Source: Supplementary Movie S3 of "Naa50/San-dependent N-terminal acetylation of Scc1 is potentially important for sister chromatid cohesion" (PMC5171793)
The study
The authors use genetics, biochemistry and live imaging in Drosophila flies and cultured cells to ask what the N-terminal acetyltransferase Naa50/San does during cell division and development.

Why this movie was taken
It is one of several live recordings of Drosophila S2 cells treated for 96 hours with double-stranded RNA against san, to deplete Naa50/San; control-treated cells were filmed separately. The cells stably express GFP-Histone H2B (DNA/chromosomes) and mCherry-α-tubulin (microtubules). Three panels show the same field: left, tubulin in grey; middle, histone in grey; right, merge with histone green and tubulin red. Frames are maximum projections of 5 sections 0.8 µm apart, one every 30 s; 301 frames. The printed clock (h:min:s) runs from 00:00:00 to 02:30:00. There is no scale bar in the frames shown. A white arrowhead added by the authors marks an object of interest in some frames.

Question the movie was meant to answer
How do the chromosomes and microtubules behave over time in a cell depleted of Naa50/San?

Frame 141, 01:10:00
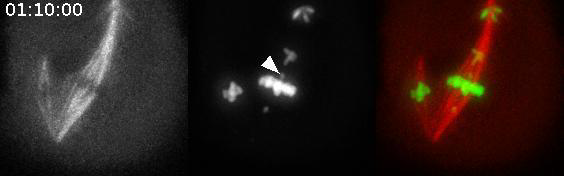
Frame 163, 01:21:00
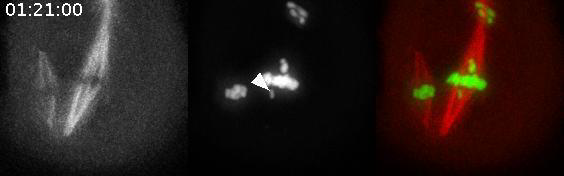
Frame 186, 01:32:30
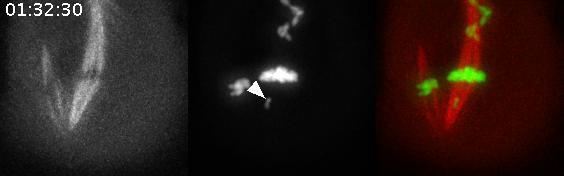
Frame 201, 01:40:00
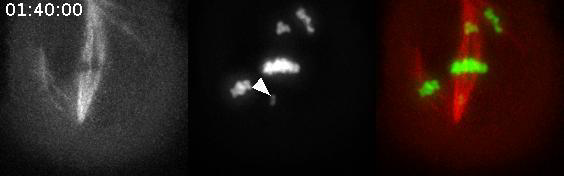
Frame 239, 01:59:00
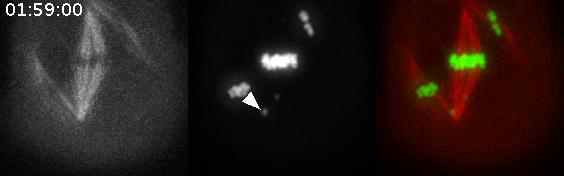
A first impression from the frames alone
Two dots once on opposite plate faces reunite, part and touch repeatedly for about half an hour, then separate widely. Seen: the dots lie on opposite plate faces by 01:02:00, are briefly hidden at 01:13:30-01:19:30, and form a short rod on one face by 01:20:00. They part and rejoin along the spindle axis at about 01:30, 01:31:30, 01:35 and 01:37:30, stay close to 01:53:00, and are far apart by 01:59:00. Inference: independent sisters sharing a half-spindle should drift apart readily, so long closeness with repeated rejoining could mean a weak elastic tether (catenated DNA or residual cohesin) that broke at about 01:56:30. Alternatives are two kinetochores on one fibre bundle, or newly meeting non-sister bodies. Reunion after separation on opposite faces would be unusual for a tether that never broke. Identity through the hidden interval rests on the authors' arrowhead.

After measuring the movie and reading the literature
Two loose chromosome dots meet, stick, and part
In one dividing fly cell with weakened sister-chromatid cohesion, two tiny chromosome bodies met on one side of the spindle, parted and rejoined, stepped together for about 14 minutes, then swung round and separated; contact or a shared resting place explains this as well as a hidden elastic thread would.

When cohesion fails before anaphase, freed chromatids have one kinetochore each and move between pole and plate. The source paper describes this as oscillation. The question is whether two such bodies in Movie S3 were tied together.

What cannot be tested here comes first: sister identity, depth, and any DNA thread. The cause is therefore open, and all measurements concern one pair in one cell.

The event is real. In the merge panel, free of the arrowhead, one dot is on the upper plate face and one below the lower face by 01:02. The lower dot dips into the plate for about three minutes and reappears alone; then a second dot emerges from the same lower face and joins it. That this is the upper dot rests on the authors' marking.

Four openings between 01:30 and 01:38 reach 7.9-11.3 px and all close within a minute. From 01:39 to 01:53 the separation is 4.7 +/- 0.4 px and the dots step together (r=0.76), not through plate motion. The pair then turns by more than 100 degrees, exchanges order and parts. Afterwards the same dots no longer step together (r=-0.19, 18 steps).

Independent motion is thus rejected for the close phase. A link, contact, sticking or one shared bundle all fit. Closeness by itself says little: a lone dot later rests at 30 px from the plate, near the pair's 28-35 px, and random lone positions fall within 5.5 px axially 61% of the time. An earlier lone stretch sat at 24 px, so the balance point is not fixed. Against an untethered account, three closures of 4.4-4.6 px in 30 s are each expected in about 6-10% of random step pairs. Against a tether, the dots hardly step together while apart (r=0.22), no thread is visible, and the final gap widens gradually.

By eye, small bodies also meet and join in Movie S10, 1 of 5 movies opened; the other four were viewed too sparsely to judge, and no control was opened.

Figures 2, 3 and 7 and Supplementary Figs 2-5 show no S3 frames and no pair behaviour. The nearest precedent opened is in fly oocytes, where separated homologs rejoin and threads were seen. What remains new is one tracked mitotic pair. Reduced cohesin makes a residual link plausible but does not show one.

Conclusion: observation confirmed; tether neither required nor excluded. Sister-specific labels, 3D tracking and a marker of ultrafine DNA threads would decide.

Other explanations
1. Elastic tether between sisters (catenated DNA or residual cohesin), about 25%. For: 4 of 4 openings closed within a minute; three fast closures (4.4-4.6 px in 30 s); coupling lost after parting; turn with separation at least 4 px and joint poleward travel at 6-8 px. Against: r only 0.22 while open; gap widens gradually from 01:53:30 with no snap; no thread; sister identity unproven; other small bodies meet in S10.
2. Two kinetochores on one microtubule bundle without contact, about 15%. For: same line within 1-2 px laterally, inside the fibre mass; parting as the arrowed dot nears the pole and moves to the left bundle. Against: does not by itself give a near-constant spacing.
3. The second body is a different small chromosome from the plate, not the upper-face dot: compatible with all the above.
4. Imaging artefact, under 5%: the event is present without the arrowhead; focus may dim one dot at 229-239.

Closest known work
Nearest: PMC2615114 (Hughes 2009; opened). Achiasmate homologs in Drosophila oocytes separate, cross the spindle, rejoin on one half-spindle, and are linked by observed heterochromatic threads. Same: association on one half-spindle and rejoining. Differs: meiosis I, identified homologs, visible threads. Left as new: one tracked mitotic pair in a San-depleted S2 cell.
PMC6168270 (JCB 2018; opened): partial cohesin loss in Drosophila leaves sisters cohered but oscillating; isolated chromatids undergo attachment-detachment cycles. No passage found on rejoining.
PMC5451211 (Piskadlo 2017; opened): topoisomerase II can re-intertwine sisters on condensin I loss, needing proximity.
PMC3149067 (Stevens 2011; opened): long metaphase arrest frees single chromatids in human cells; no match for rejoining or tethers.
PMC3338505, PMC4686863 (not opened, search abstracts): PICH, BLM and topoisomerase II on ultrafine bridges.

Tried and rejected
- Arrowhead artefact: rejected with the merge panel.
- Drift as cause of co-motion: mostly rejected (A-B 0.73 against 0.30 with the plate; -0.19 after parting).
- Closeness alone as proof of a tether: rejected; lone dots hold a similar depth.
- My earlier statement that closures are no faster than ordinary steps is narrowed: single-dot steps reach 6.4 px, but relative closures this large occur in only about 6-10% of random draws.
- Fit artefact: single-dot controls 2.5-3.4 px in 12 of 13 frames, one outlier. Fits from frame 240 failed and were not used; a peak tracker was used there.
- Brightness matching across the hidden interval: uninformative, fitted volumes vary.

